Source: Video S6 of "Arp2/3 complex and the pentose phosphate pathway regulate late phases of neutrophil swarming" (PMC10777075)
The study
The authors adapt a swarming-on-a-chip platform, in which heat-killed Staphylococcus aureus particles are printed in circular patterns on thin glass coverslips, for live confocal microscopy. They use it to look at single cells and subcellular structures inside dense clusters of neutrophils.

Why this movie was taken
It is part of the description of how individual neutrophils deal with the particles while a cluster forms. Primary mouse bone-marrow neutrophils express Lifeact-GFP, which labels filamentous actin (cyan). The heat-killed S. aureus particles are fluorescent (magenta). No drug treatment is mentioned. Each time point is a projection of a confocal z stack (21 slices, 7.4 µm), at 0.67 frames per min, about 90 s apart. Time is given as min:s. The file opens with a text title card and ends with two side-by-side grid views of the magenta channel alone, labelled "start" and "30 min". The pattern diameter and the scale of this movie are not stated.

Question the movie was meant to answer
What happens between individual neutrophils and the surface-bound particles over time, and where do actin and particles go?

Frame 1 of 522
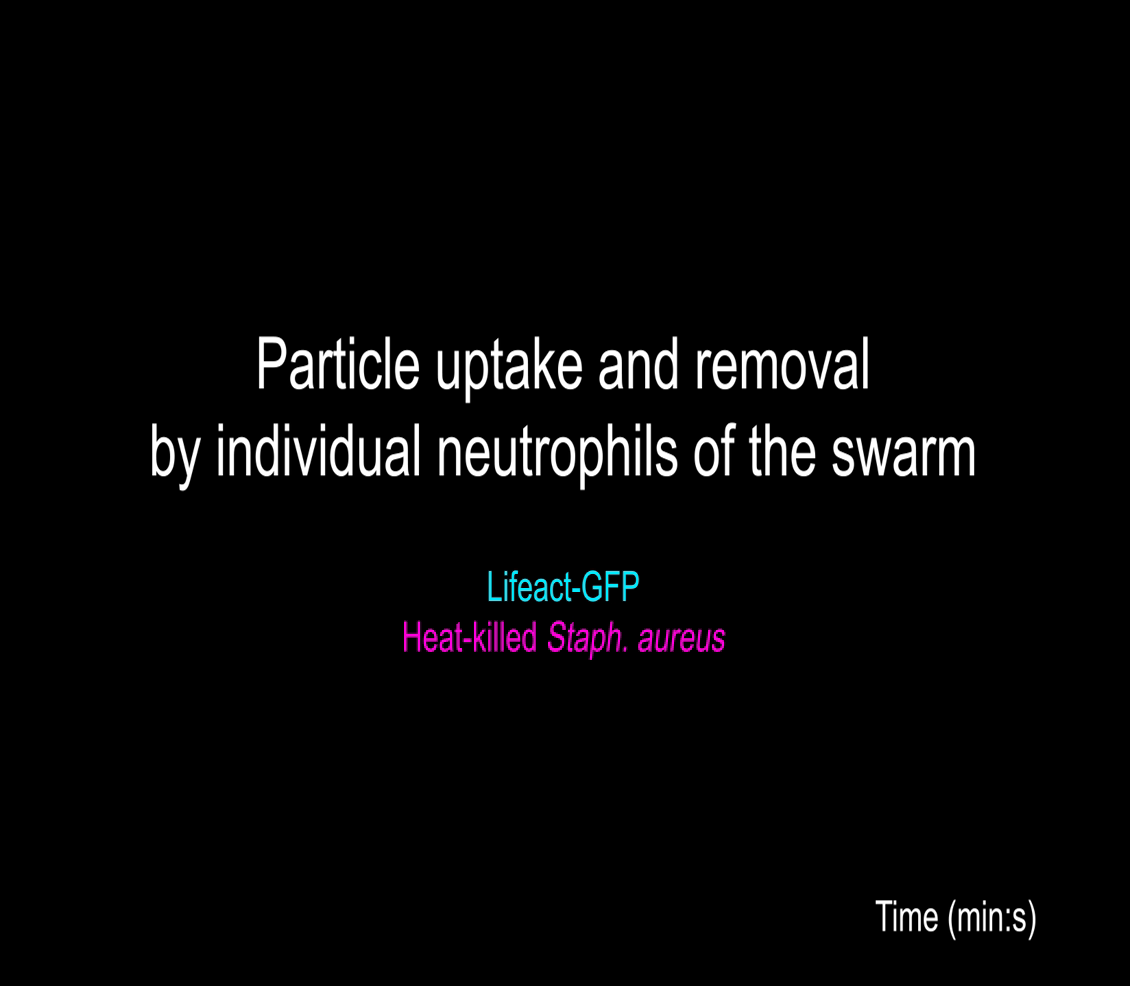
Neutrophils are short-lived phagocytes that converge on microbes too clustered or too large for one cell to clear. In other work, early arrivers that meet a target release attractants, chiefly leukotriene B4, which recruit more neutrophils into a swarm. Here primary mouse bone-marrow neutrophils meet heat-killed *Staphylococcus aureus* fixed in a printed patch. The particles cannot divide, secrete toxins or flee, so any displacement should come mainly from the cells or from passive detachment.

Crawling and engulfment both draw on actin. Branched filaments nucleated by Arp2/3 push out the leading edge, and, when surface receptors bind a particle, build a cup around it; actin normally disassembles as the phagosome seals. Lifeact-GFP reports where filaments gather, while the particle label shows where the bacteria go. Because the particles stick to the glass, a neutrophil must probably also pull them free. At 90 s intervals, fast cup formation may fall between frames, and a projected stack cannot by itself separate a particle inside a cell from one above or below it.

No cells or particles are visible yet: this is the title card, which names "uptake and removal" as the authors' reading. The swarm's starting state is still unknown, and that claim remains to be tested.

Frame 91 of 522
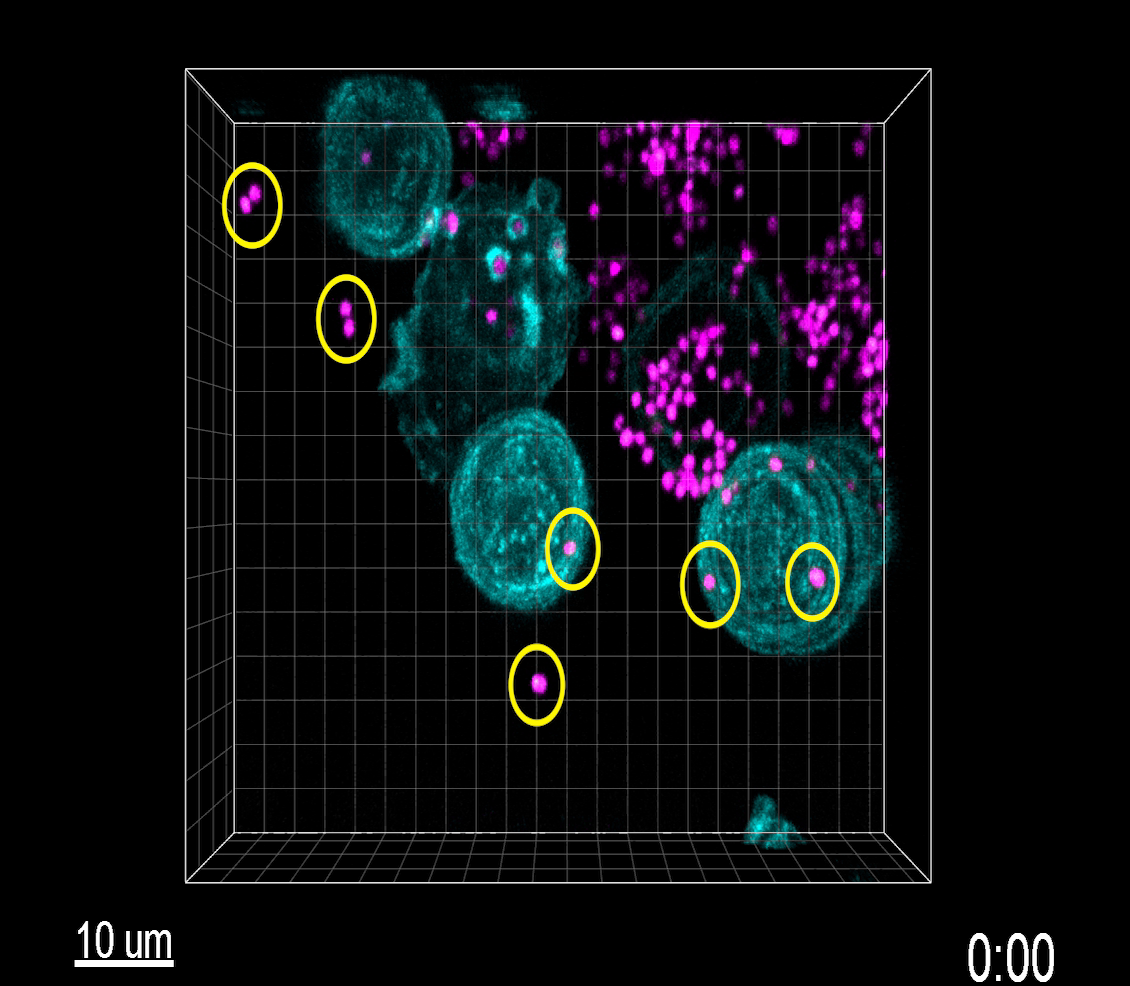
The neutrophils have already engaged the edge of the bacterial patch at 0:00, so this is not a naive start. The flattened cell with a ruffled margin is probably crawling or probing, and Lifeact gathers into bright rings around several particles in it. These fit phagocytic cups or newly closed phagosomes still coated in actin, though one still image cannot show whether they are closing. Other neutrophils are compact, with Lifeact mainly along the cortex and little around their particles; their oval outline partly reflects a vertically stretched display, and their concentric bands probably reflect stacked optical slices.

A very faint Lifeact outline surrounds many densely packed particles. It could be a dim reporter cell already loaded with bacteria, or one lying over the patch.

The circled particles provide the test: some lie alone on bare glass, others overlap cells without obvious actin rings. Whether they move with a cell will help separate uptake from mere overlap.

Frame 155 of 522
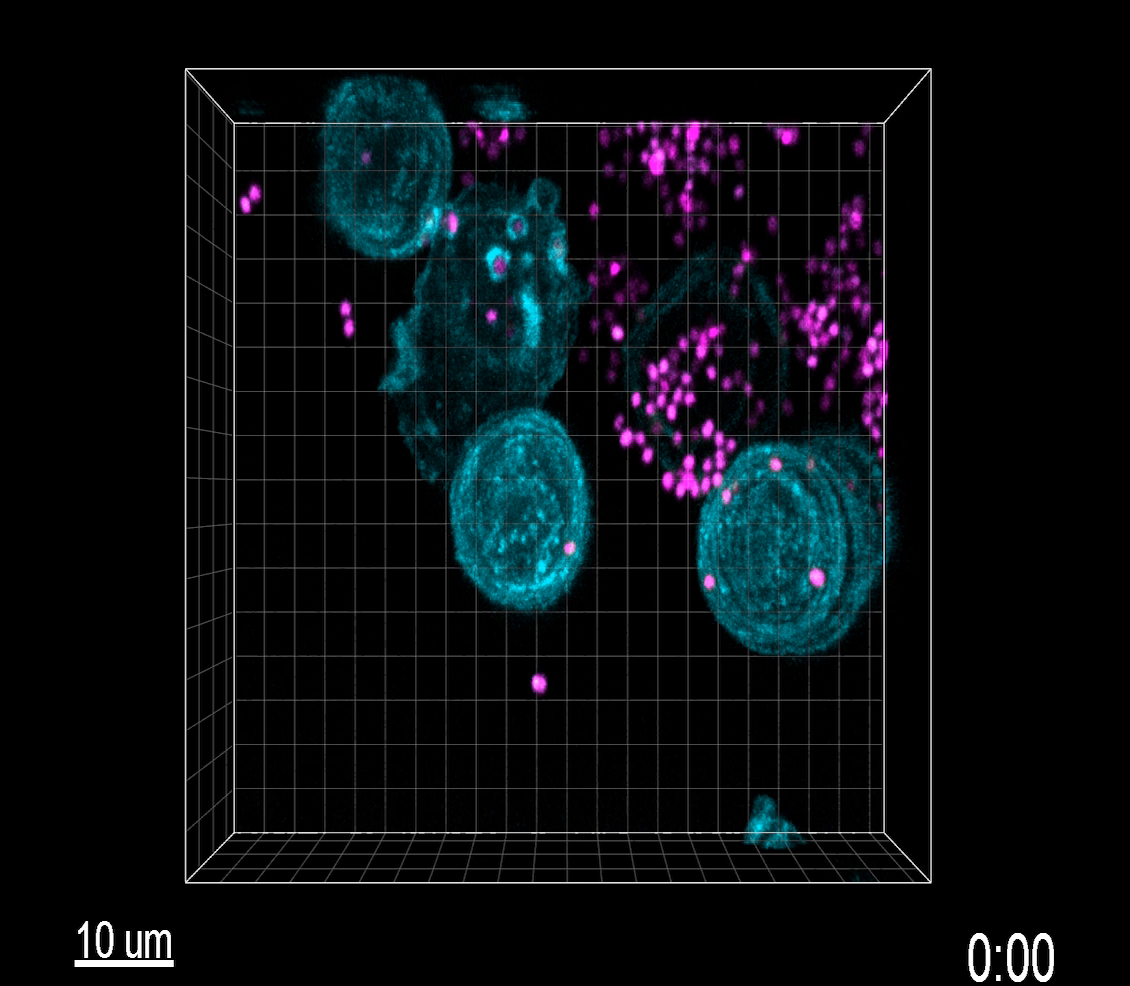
The neutrophils have not done anything new, because the clock still reads 0:00. This is the same moment held on screen with the circles removed, so identical actin rings and particle positions say nothing about how stable they are.

The held view does give a baseline. By the 10 µm bar, the compact neutrophils are roughly 13 µm across their narrower axis and the isolated particles about 1 µm. That size fits single *S. aureus* cocci, with the pairs on bare glass probably two cocci still joined or lying side by side. Such targets are small enough for one neutrophil to engulf several, so the challenge here is probably their number and their attachment to the glass rather than their size. Cell-free particles beyond the patch edge remain the clearest test: if a neutrophil reaches one and it then travels with that cell, capture becomes much more likely than chance overlap.

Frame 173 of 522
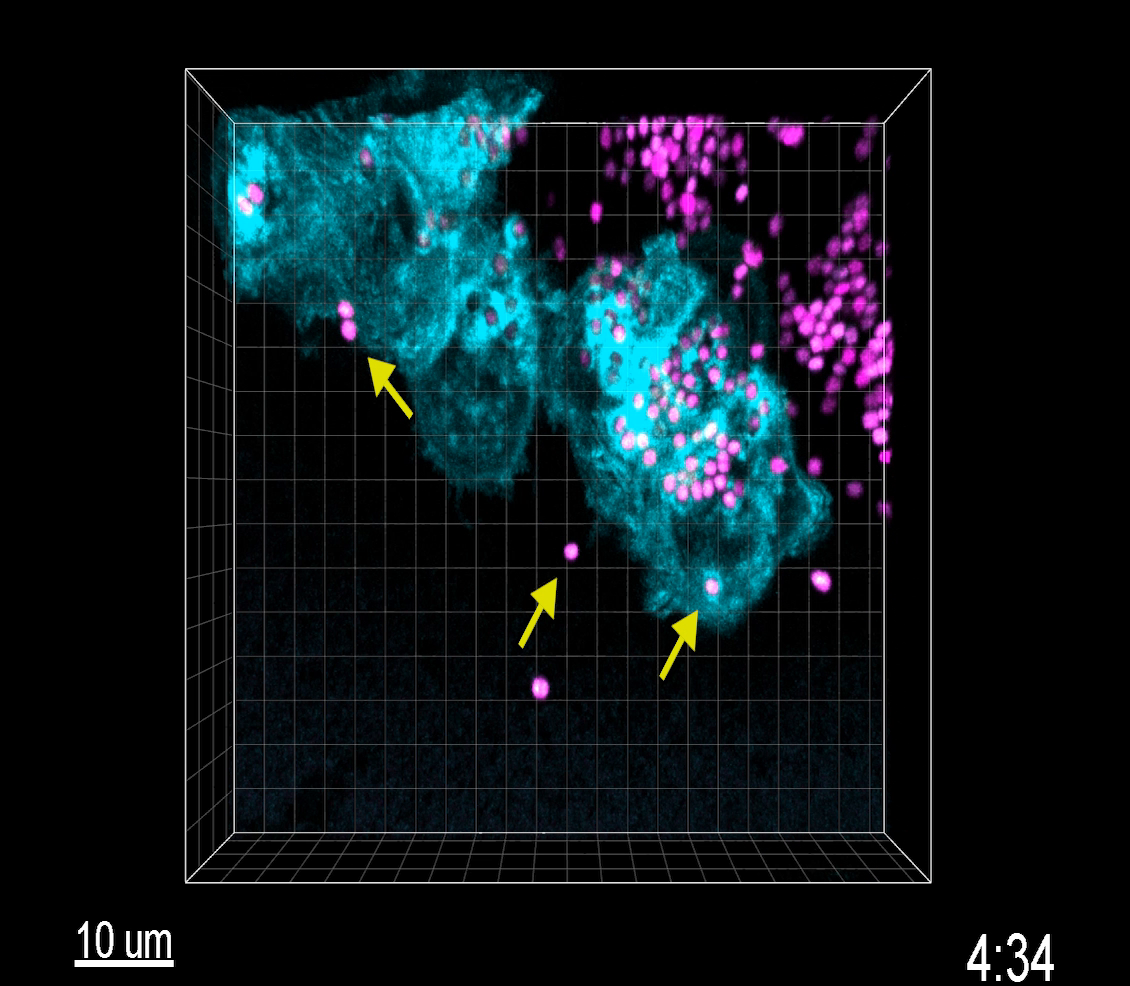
The neutrophils have changed from compact cells into polarized, spread ones and are moving onto the patch without yet clearing it. The central compact cell gathered a dense Lifeact cap by 1:30 that became a broad band by 3:02. By 4:34 an actin-rich cell covers the densest bacteria, though 90 s gaps make identities uncertain. Branched actin assembly probably drives this spreading; dark, particle-sized gaps edged by Lifeact suggest cups forming around several targets. Brighter background means part of the Lifeact rise may be display scaling.

Particles beneath and around these cells hold nearly the same positions. One beside the central cell was left on bare glass after 1:30; another was uncovered, then covered again. Overlap therefore was not capture: adhesion probably still resists the cells. The earlier actin rings are missing at 1:30, but bacteria dim together then, so a focus shift contributes. At 3:02 the bacteria are bright again, yet at least one ringed particle sits in place without its ring, so that cup probably stalled or let go. The faint outline shifted without its bacteria, so it was a cell over the patch, not a loaded one.

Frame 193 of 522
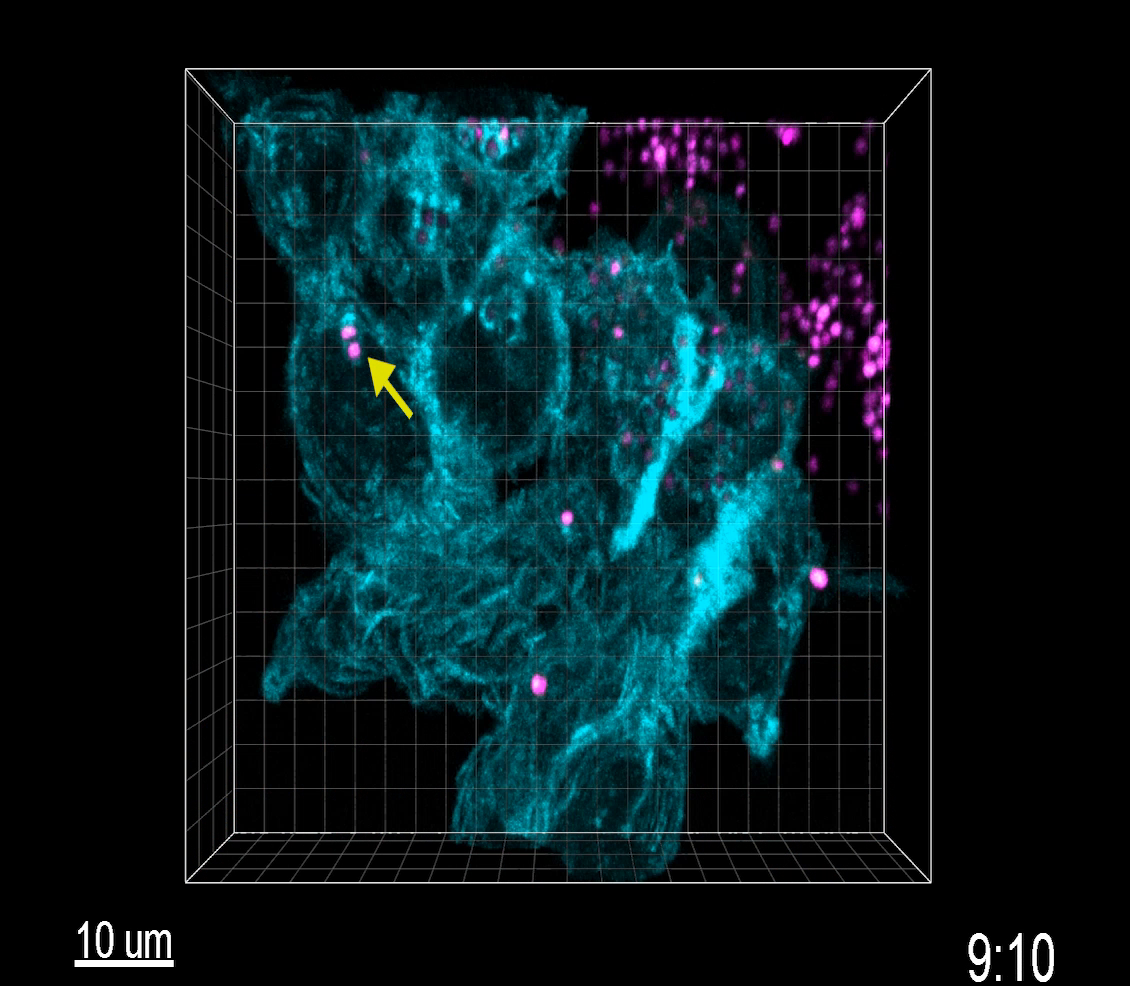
The neutrophils have begun freeing outlying bacteria from the glass, each in a short actin burst, while the crowded bacteria beneath them lose their signal in place. By 6:06 a thin protrusion has wrapped the isolated particle in Lifeact and a bright ring encloses the pair; neither was coated at 4:34. By 7:37 the pair's ring is gone and the pair has turned. By 9:10 the single particle has lost most of its coat and shifted about 2 µm toward the cluster, whereas two untouched particles stayed put, so drift is unlikely. A second pair, coated at 4:34, was a row of about five cocci by 7:37 and had left by 9:10, so its cell probably carried several. Cup actin probably pushes membrane around the target and helps break its adhesion, then disassembles as the phagosome closes, though sealing is not shown. Ring loss alone thus does not mean a stalled cup, as I suggested earlier.

The crowded group was edged in Lifeact at 6:06, dimmer at 7:37, and by 9:10 only about 20 of 47 particles are detectable, within 0.5 µm of their old places. Uncovered particles dimmed by only about a third, so focus explains only part. Quenching or breakdown inside cups fits better than sideways removal. Newcomers now overlap the first cells, consistent with recruitment, and two dense Lifeact bands may be contracting edges or contacts.

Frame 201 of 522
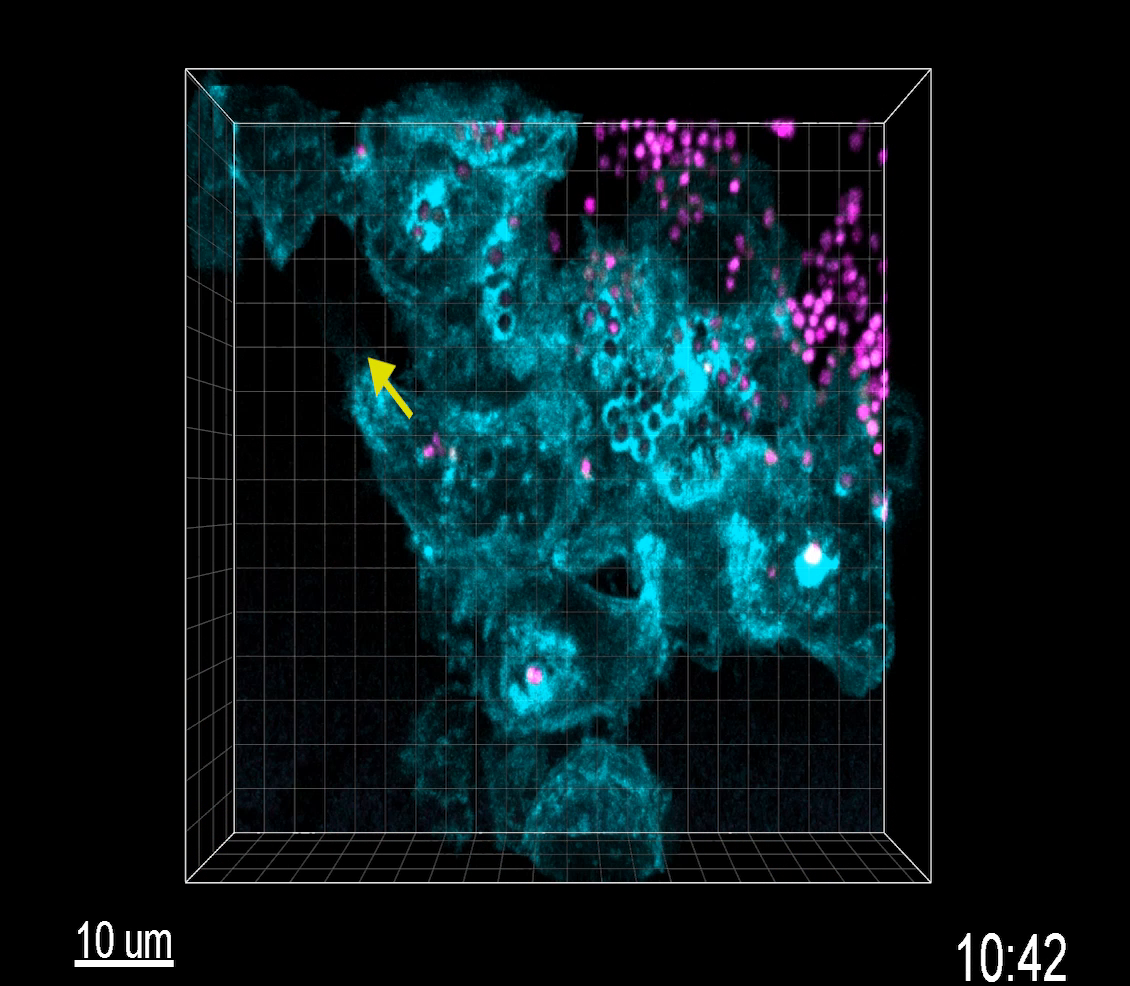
The neutrophils have carried bacteria away at the edge of the patch, while the crowded bacteria have faded inside a honeycomb of actin. The pair's site is bare at 10:42, and about three particles lie inside the retracted cell margin, roughly 11 µm toward the cluster. If some are the same bacteria, they travelled with the cell at crawling speed, which fits capture, although the 90 s gap hides the path. The single particle wrapped earlier has also moved about 4 µm deeper.

In the cluster, the straight Lifeact band has given way to particle-sized rings with dim or dark centres. These centres lie where the crowded bacteria had been, once a shared field shift of about 0.7 µm is allowed for. The rings are therefore probably adjoining cups or packed phagosomes around bacteria that lost their label, rather than empty folds. Uncovered bacteria have regained their brightness, but only about 12 of the 47 crowded ones are detectable, so focus cannot explain this loss.

Of two bright single particles with little Lifeact at 9:10, both now in dense actin, one has barely moved relative to the field and the other has shifted about 1 µm. Actin can therefore gather before detachment.

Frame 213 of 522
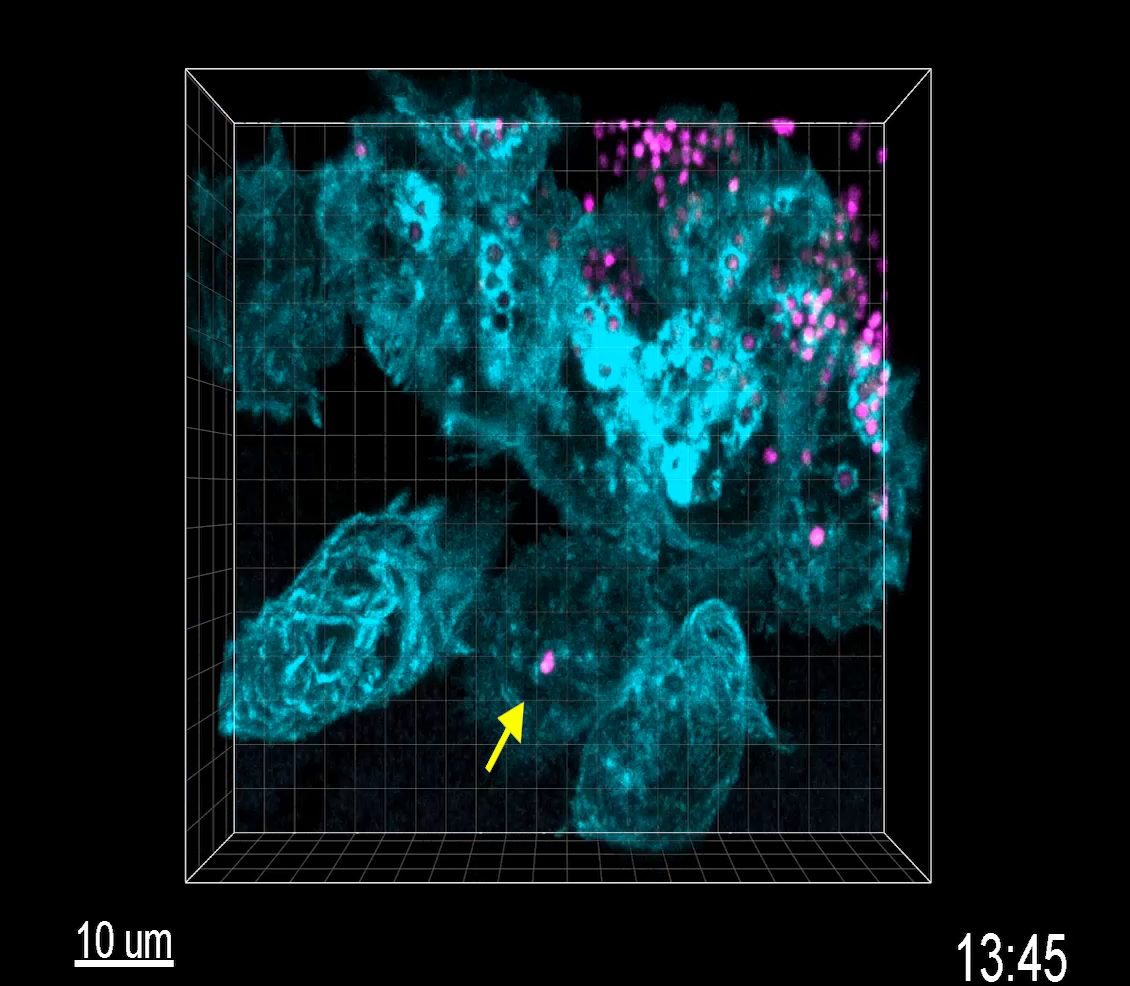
The neutrophils are now releasing the actin coats around two captured single particles, following the order I proposed. At 10:42 both sat in dense Lifeact. By 12:13 one had only a compact patch on one side and the other had lost most of its coat. By 13:45 both are nearly bare of actin yet still overlie cells, displaced roughly 1–2 µm. A cup that frees the target, then disassembles as it closes, fits best, though sealing remains unproven.

Where the crowded bacteria had been, the opposite holds: Lifeact has thickened into a bright mass with rings still visible in it, although few of those bacteria can now be detected and uncovered ones remain bright. Actin there has outlasted the bacterial signal instead of leaving after uptake, so those targets are being handled differently from the isolated ones. Cells have also spread over a neighbouring group that was uncovered, some of whose bacteria are now edged in actin but still bright.

The cluster's outer cells drew back by 12:13, and the carried pair can no longer be followed. A ridged newcomer without visible particles has arrived beside the cluster, so recruitment probably continues.

